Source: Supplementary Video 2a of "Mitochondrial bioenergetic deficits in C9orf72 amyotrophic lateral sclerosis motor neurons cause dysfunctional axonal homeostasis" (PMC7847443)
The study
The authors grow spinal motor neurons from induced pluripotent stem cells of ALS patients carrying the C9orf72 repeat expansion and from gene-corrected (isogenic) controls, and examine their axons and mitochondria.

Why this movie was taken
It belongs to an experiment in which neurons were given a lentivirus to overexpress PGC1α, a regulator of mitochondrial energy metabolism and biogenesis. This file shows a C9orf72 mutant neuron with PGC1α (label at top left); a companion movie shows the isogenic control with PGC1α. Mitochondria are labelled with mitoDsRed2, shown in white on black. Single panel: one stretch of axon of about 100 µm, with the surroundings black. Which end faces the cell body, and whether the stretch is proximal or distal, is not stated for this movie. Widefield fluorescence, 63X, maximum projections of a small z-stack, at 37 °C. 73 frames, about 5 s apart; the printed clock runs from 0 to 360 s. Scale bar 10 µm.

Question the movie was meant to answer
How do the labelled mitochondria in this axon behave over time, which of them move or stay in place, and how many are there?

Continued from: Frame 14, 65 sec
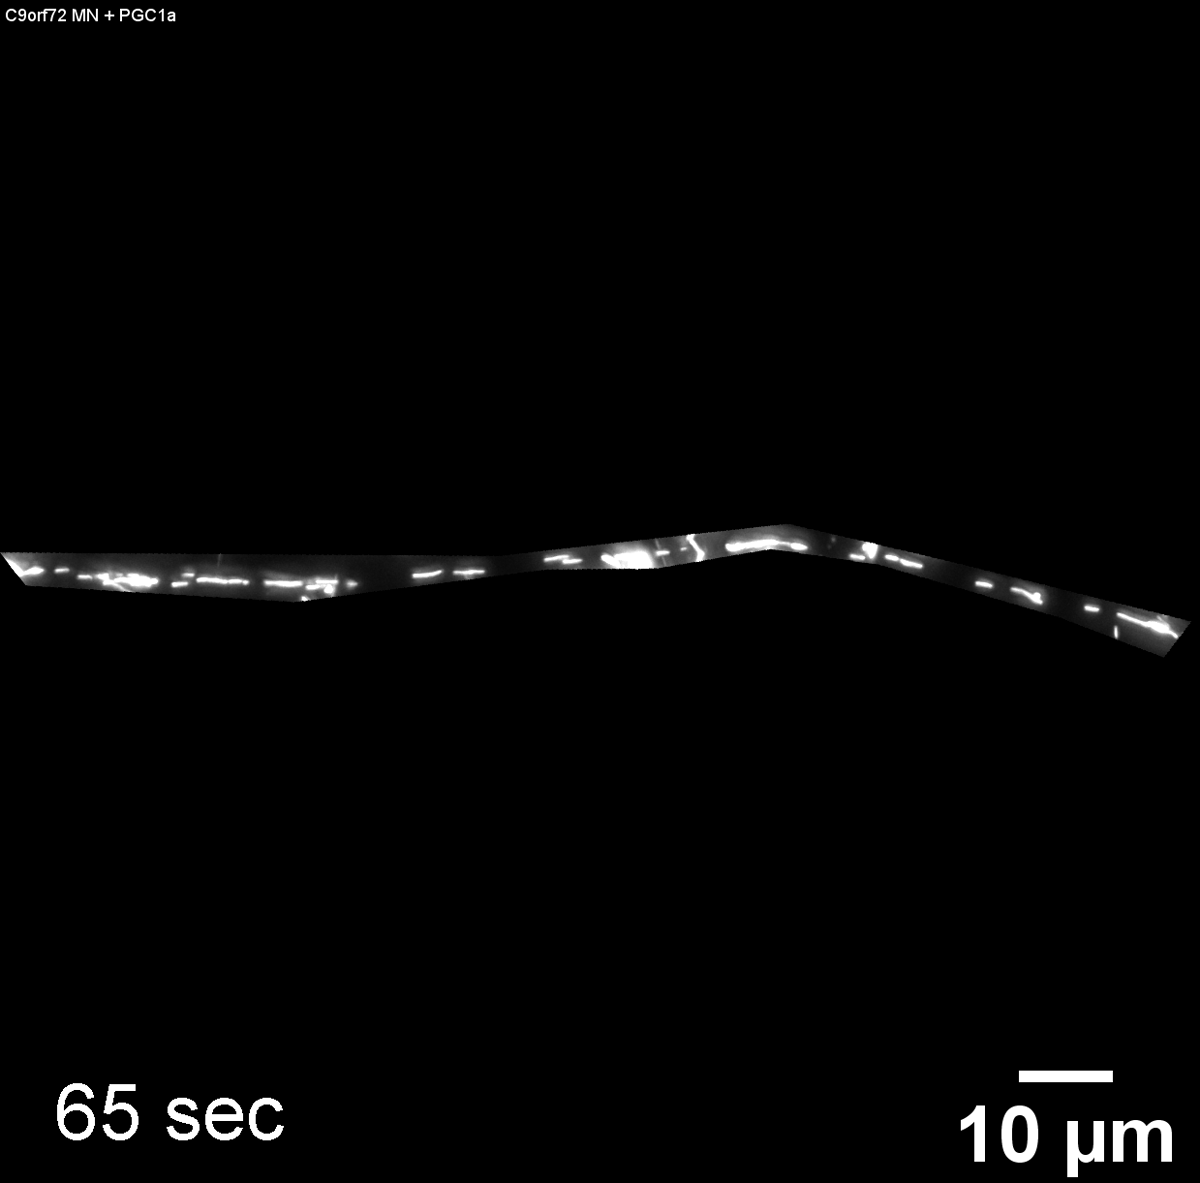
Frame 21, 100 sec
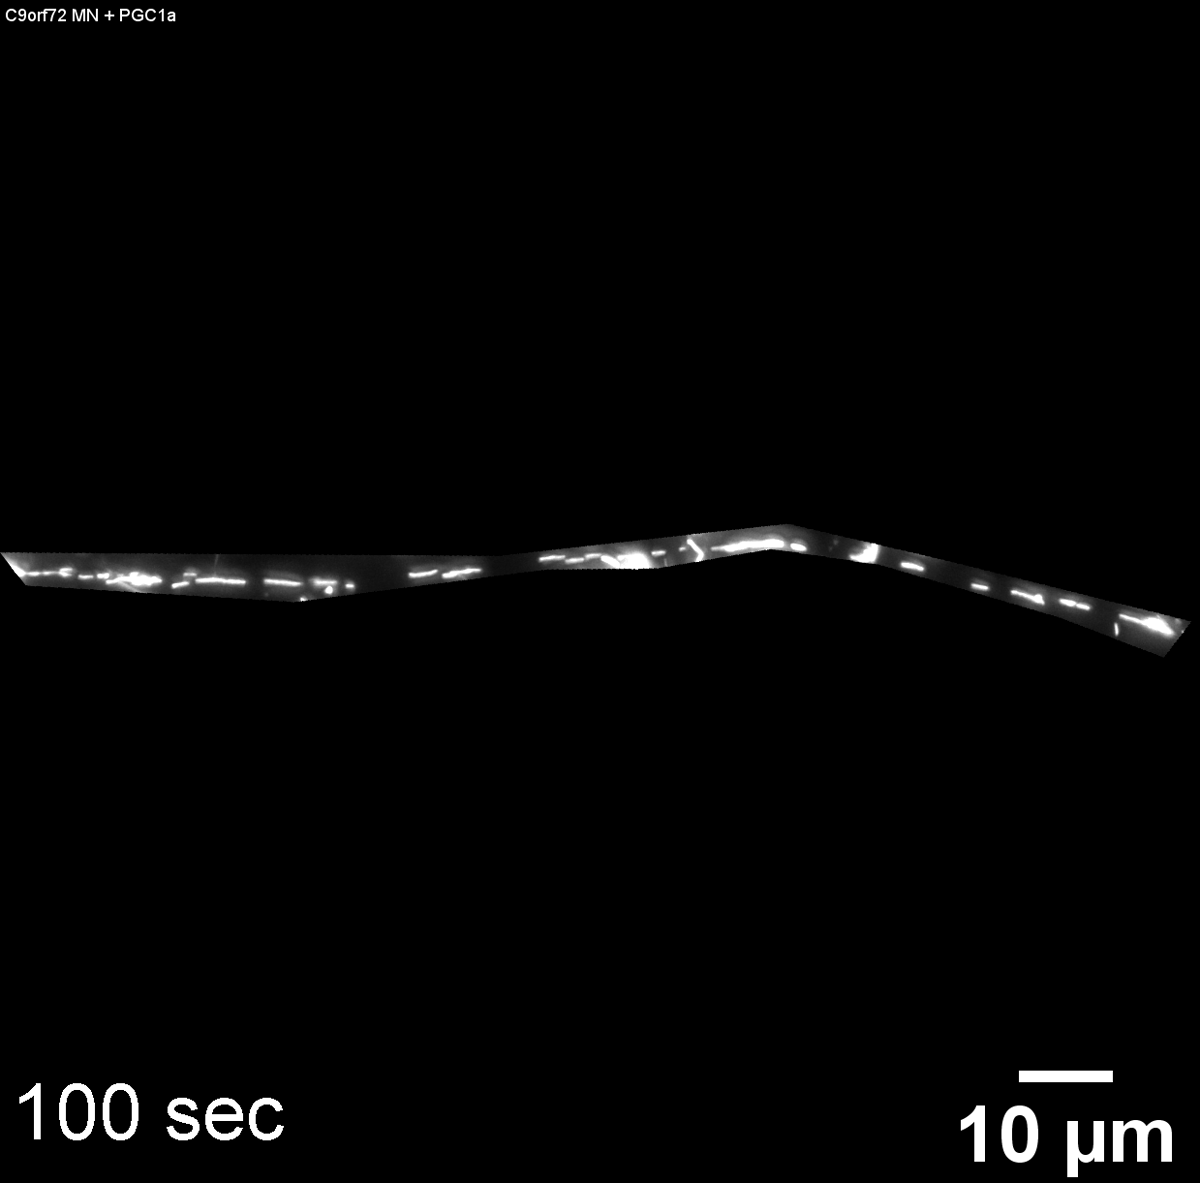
The long gap before the central accumulation is working as a transit lane: motors carry mitochondria across it without leaving any behind. By 70 s a thin strand, probably the traveller that had just passed the parked rods, pokes into the gap. At 75 s the first rod beyond has a tail facing the gap. At 80 s a second piece is in the gap while the far rod of the pair has a forward tail, so at least two mitochondria probably crossed. By 90 s the gap is clear and the pair overlaps, its far rod lengthened, so the slower one (about 0.6 µm/s) probably parked there.

A strand links the central accumulation to the oblique neighbour at 75 s, then lies along that neighbour and, by 90–95 s, reaches the bend rod. A mitochondrion probably left the accumulation toward the bend, at only about 0.3 µm/s. By 100 s a thin piece lies at the accumulation's gap-facing edge, either arriving or leaving.

Beyond the bend, traffic runs the other way. A piece beside the small mitochondrion at 80 s is gone by 85 s, when two pieces cross the next long space; by 90 s a short one sits beside the rod nearest the oblique mass, just vacated by another that was near the bend at 85 s. Their identities are unproven. From 90 s a second mitochondrion lies beside the small one, and both edge toward the bend.

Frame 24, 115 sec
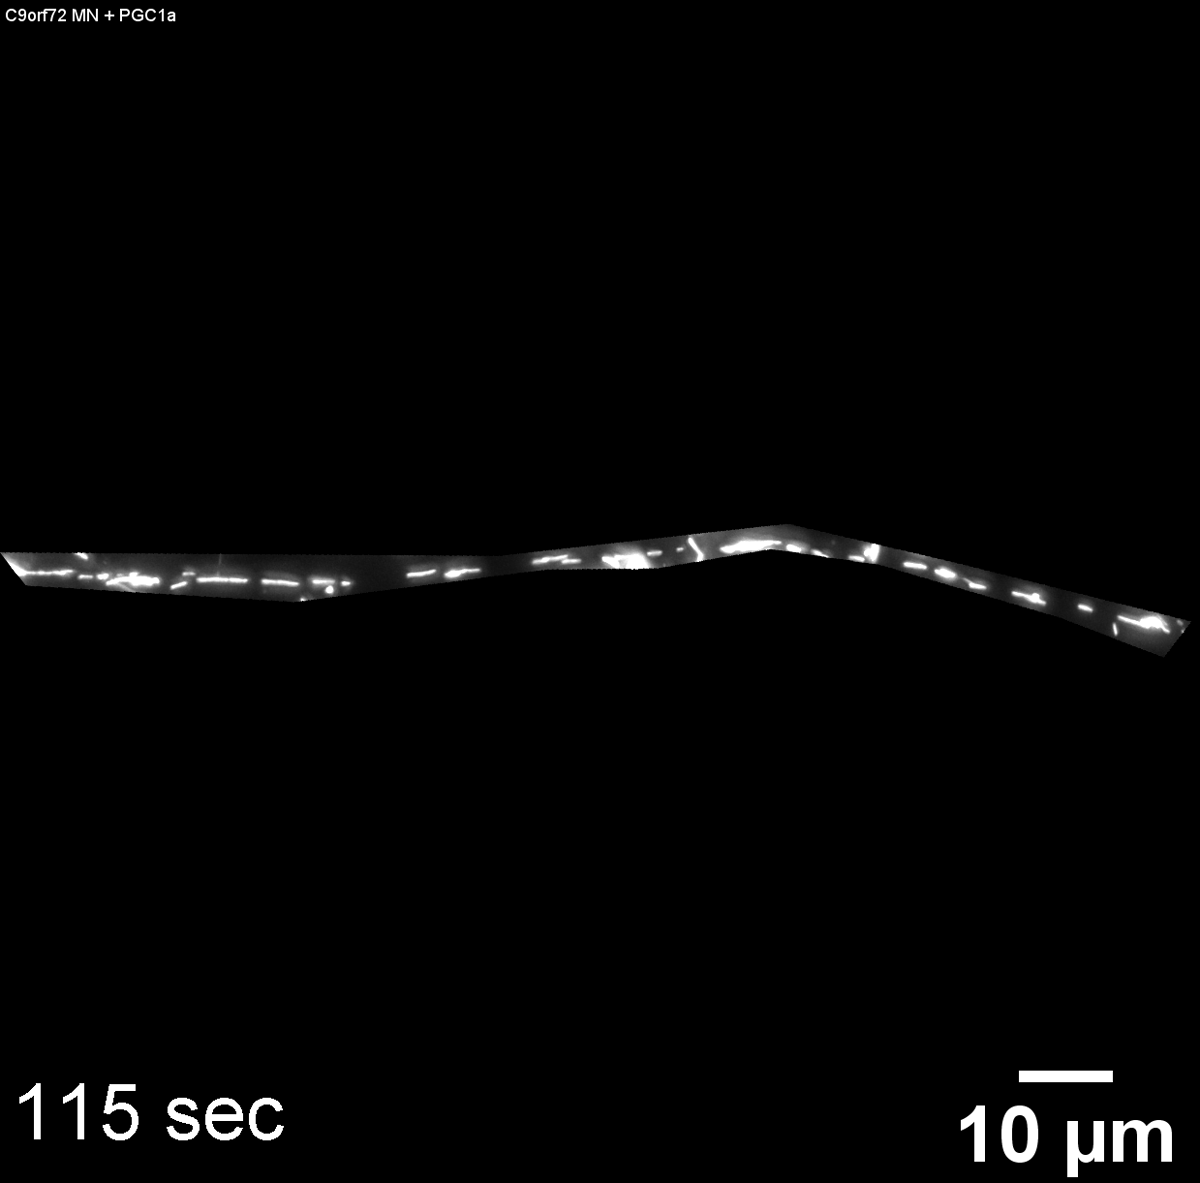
Beyond the bend, motors take one of the two paired mitochondria toward the bend and leave its partner in place, so neighbours need not travel together. By 105 s a piece lies against the next group's outer edge, and by 110 s a similar one is past that group. If it is the same organelle, it averaged about 1 µm/s and slid past parked residents. By 115 s it can no longer be separated, probably overlapping one of the next rods.

Closer to the bend, another short mitochondrion appears beside a resident rod at 110 s and looks fuller by 115 s, perhaps because the traveller joined it. Nearer still, the short mitochondrion that sat beside the rod next to the oblique mass has left by 100 s. A tail reaches from the mass toward the bend at 105 s, and a small piece lies closer to the bend rod at 110 and 115 s, which fits one organelle slowing from about 0.5 to 0.2 µm/s as it nears the bend.

The central accumulation loses its thin gap-facing piece by 115 s as the staggered rods reach about 1 µm farther into the gap, so it probably moved outward among them. Near the outer accumulation, an oblique mitochondrion moves off-axis to the crop edge, suggesting a crossing neurite or branch. Most others stay parked.

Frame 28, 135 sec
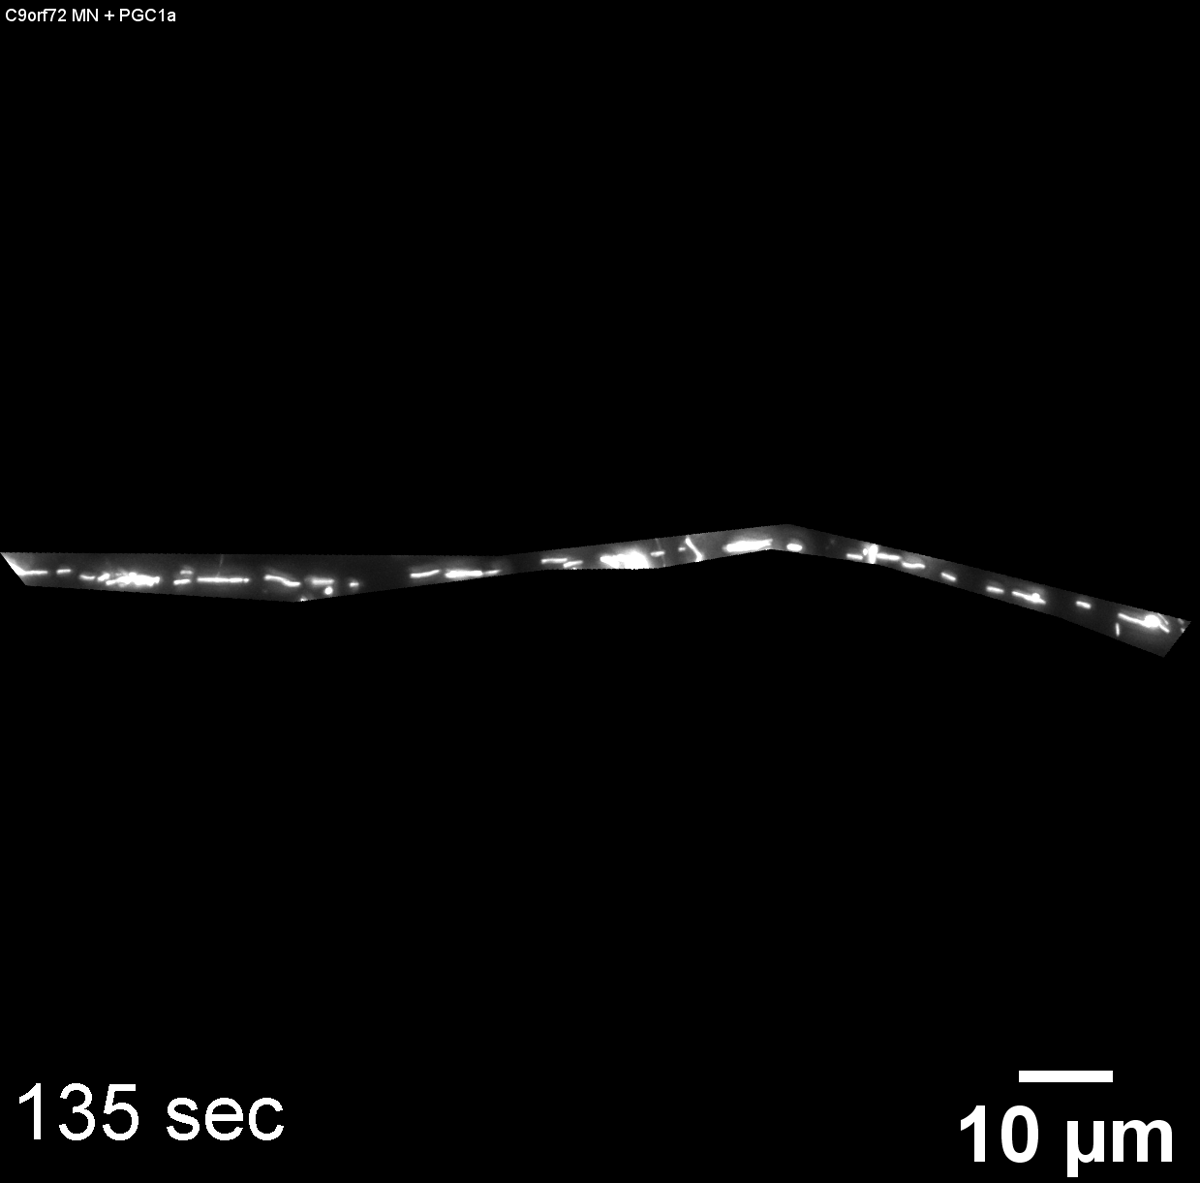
Motors now carry mitochondria away from the bend through a region where I earlier followed traffic toward it, so this part of the axon supports two-way transport. In the shorter gap before the central accumulation, a mitochondrion emerges beside the staggered rods at 120 s, covers about 2–3 µm by 125 s (roughly 0.5 µm/s), pauses, then reaches the far rod pair by 135 s.

Another probably leaves the oblique neighbour, bridges toward the central accumulation at 125 s, thickens the small piece beside it at 130 s and is inseparable by 135 s.

Beyond the bend, one mitochondrion shifts nearly 2 µm farther out by 120 s, then parks. Meanwhile a neighbouring rod shortens and a strand appears beside the oblique mass at 135 s. A traveller sliding past a resident rod toward the bend at about 0.7 µm/s fits this, though fission may have released it.

The accumulation cores and most long rods stay parked.

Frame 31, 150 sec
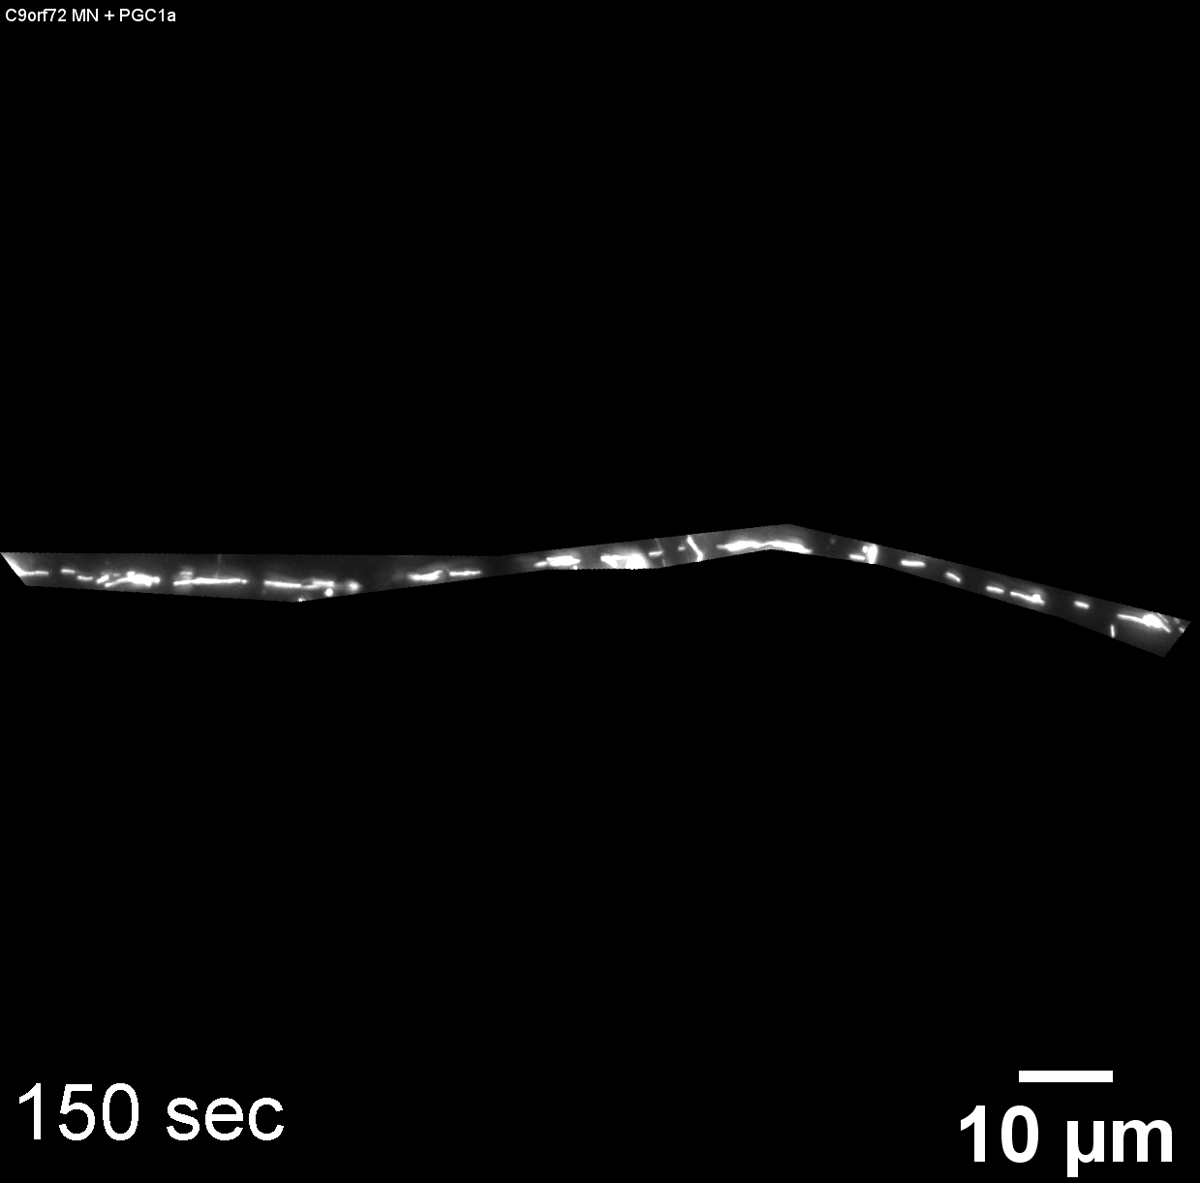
Motors carry a mitochondrion from beyond the bend to the parked rod there, which favours the earlier reading of a traveller over a piece released on the spot by fission. The strand between the oblique mass and the next rod is gone by 140 s, when a faint extension appears on the mass's bend-facing side. By 145 s the bend rod and its small neighbour form a strand about 10 µm long, still present at 150 s. One mitochondrion moving at roughly 1 µm/s and overlapping the residents fits; fusion is possible but unproven.

Traffic runs both ways beyond the central accumulation. A short mitochondrion lies in the gap before it at 145 s and probably reaches the staggered rods by 150 s (about 0.8 µm/s), as they thicken and gain a gap-facing tail. Another piece lies in the long gap against the far rod pair at 145 s. By 150 s the small mitochondrion at the gap's outer edge is fuller, so the piece probably crossed outward at about 1 µm/s; part of it may instead have drawn back to the pair, whose first rod also looks longer.

Toward the outer accumulation, two sets of neighbouring rods now look continuous, through overlap, contact or fusion. The accumulation cores and the rods toward the far end beyond the bend remain largely parked.

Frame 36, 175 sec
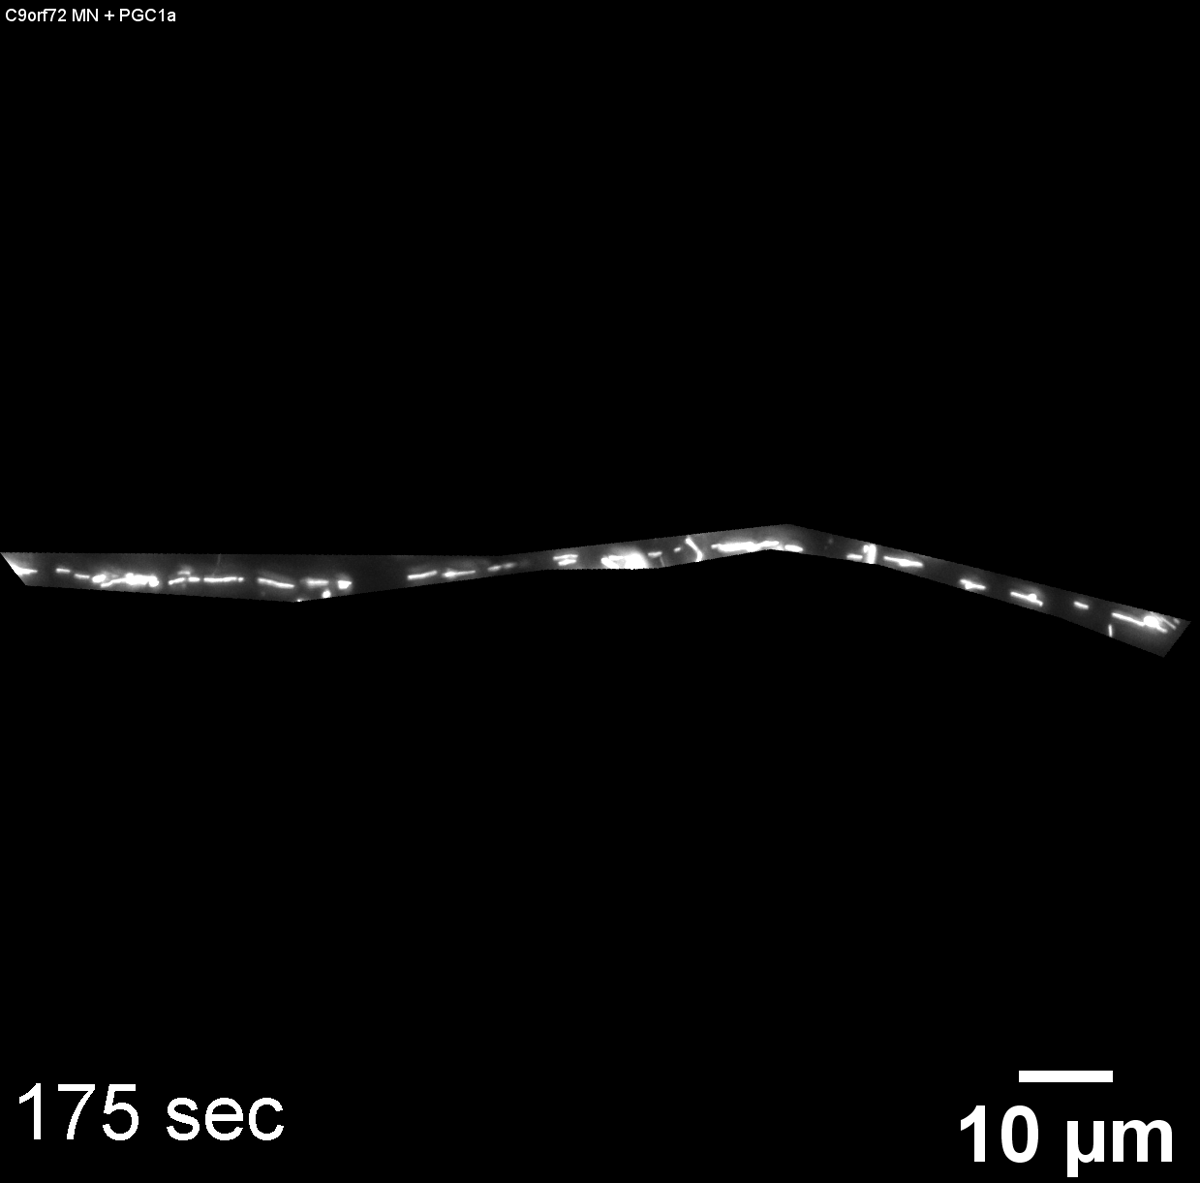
Motors run mitochondria outward from the central accumulation's side, toward the outer accumulation. At 160 s the staggered rods lose their gap-facing tail as a piece appears about 6 µm away, beside the far rod pair. The pair's first rod fills at 165 s, faint material lies in the long gap at 170 s, and the small mitochondrion at its outer edge is fuller at 175 s. One organelle at about 1.1 µm/s explains this, although a thin strand already at that edge at 165 s is separate. That strand may head the other way, since two small pieces stand in the gap before the staggered rods at 175 s. Farther out, residents thicken in turn from 160 s until the outer accumulation's inner edge is full at 175 s, as an earlier outward traveller would do.

Motors also carry a mitochondrion away from the bend. The strand there extends about 3 µm outward at 165 s as the bend rods return toward their separate shapes, the oblique mass lengthens at 170 s, and the next rod gains a bend-facing half at 175 s, about 0.8 µm/s throughout. The strand was therefore probably overlap rather than lasting fusion.

Farther along that arm, two short mitochondria give way by 170 s to one rod between their old positions, probably by converging. The accumulation cores stay parked.

